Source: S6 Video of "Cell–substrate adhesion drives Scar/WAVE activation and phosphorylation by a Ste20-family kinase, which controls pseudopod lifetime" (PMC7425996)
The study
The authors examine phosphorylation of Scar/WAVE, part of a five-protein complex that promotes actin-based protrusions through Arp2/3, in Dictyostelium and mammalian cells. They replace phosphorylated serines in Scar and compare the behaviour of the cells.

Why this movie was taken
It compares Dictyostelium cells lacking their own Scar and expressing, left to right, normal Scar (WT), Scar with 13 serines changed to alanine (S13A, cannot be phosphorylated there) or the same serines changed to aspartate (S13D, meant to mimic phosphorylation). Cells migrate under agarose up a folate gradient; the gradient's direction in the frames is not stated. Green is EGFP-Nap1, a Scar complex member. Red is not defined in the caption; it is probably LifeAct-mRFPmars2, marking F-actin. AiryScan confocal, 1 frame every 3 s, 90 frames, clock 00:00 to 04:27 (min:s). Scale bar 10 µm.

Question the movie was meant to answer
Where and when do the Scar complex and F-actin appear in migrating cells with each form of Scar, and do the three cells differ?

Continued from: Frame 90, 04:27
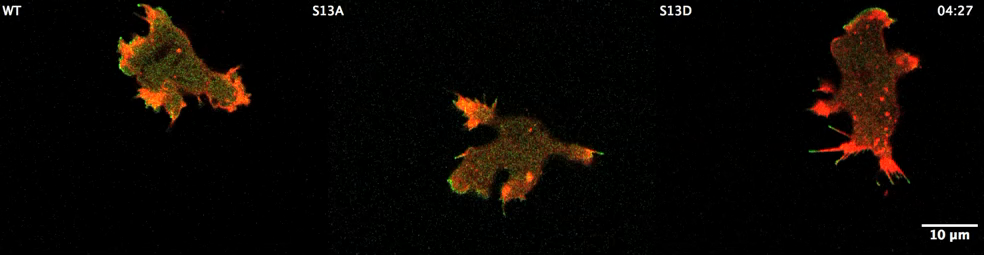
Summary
These cells crawl by repeatedly building and dismantling actin-rich pseudopods. The Scar complex, reported by Nap1, gathers at the membrane and presumably activates Arp2/3 there. F-actin (probably the LifeAct signal) then fills in behind it, often within 3-12 s. When Nap1 leaves, growth often stalls and the lobe turns spiky, loses F-actin or is withdrawn.

The WT cell moved about 9 µm by 00:51, then stalled with competing ends (about 3 µm net by 03:03). When one end became a compact, blebbing rear from 03:09-03:42, probably through myosin II contraction, it crawled about 20 µm in the next 70 s.

The S13A cell advanced about 40 µm overall, alternating between scattered lobes and broad Nap1-lined fronts (01:45-02:03, 03:15-03:24). It kept its direction after each front broke up.

The S13D cell advanced more than 30 µm, alternating between several narrow protrusions (00:51, 02:51-03:24) and broad Nap1 edges (00:21-00:27, 02:33-02:39, 04:24-04:27). Distances leave out re-centring jumps.

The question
The movie answers partly. It clearly shows where and when: in all three cells Nap1 marks the outermost edge of growing lobes and many spike tips, and where the order is resolved it usually precedes F-actin fill-in (S13D 00:18-00:30; S13A 03:15-03:24; WT 04:12-04:18). Phosphorylation at these serines is therefore not required for recruitment or removal, and the charged form does not block either, agreeing with later reports that it tunes the complex after activation (PMC7781634).

It does not separate the mutants. Measured along the outline, S13A and S13D had similar Nap1 coverage and similar longest arcs, and which ranked higher changed with the threshold; WT usually had shorter arcs. In this study's companion movie of 8-serine versions, the single S8A cell did hold longer, longer-lived Nap1 arcs than the S8D or WT cell. In later work changing Scar and Abi together, patches lasted 16 s in the unphosphorylatable form, 11 s in WT and 8.7 s in the charged form (PMC8700165). One cell per form here, with unmatched marker levels and brief focus changes, can neither confirm nor refute that.

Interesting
1. Nap1 remains at the tips of spikes left by withdrawing lobes (S13A 00:39; S13D 04:27). The complex may be retained there, or may support filopodia; the filopod-like spikes of cells lacking Scar and WASP carry VASP and the formin dDia2 at their tips (PMC5800805). I am confident of the location, not its role. Imaging active Rac, Arp2/3, VASP and dDia2 at these tips, with faster frames, would help.

2. Several F-actin-poor bulges acquire Nap1 and then F-actin (S13D 00:18-00:27; WT 01:15-01:33). The S13D bulge leaves an F-actin line behind, as blebs do (PMC7007555), so a bleb may seed a Scar-driven pseudopod. Confidence is moderate, because 3 s frames cannot resolve how fast they expand. A membrane and cortex marker, plus myosin II inhibition, would test this.

3. F-actin spots with little Nap1 lie inside all three cells throughout, and often collect toward the S13D rear (01:00-01:15). They resemble the F-actin-positive WASP spots of endocytic pits (PMC6926487), but their identity here is a guess. Clathrin and WASP markers, with TIRF imaging, would test this.

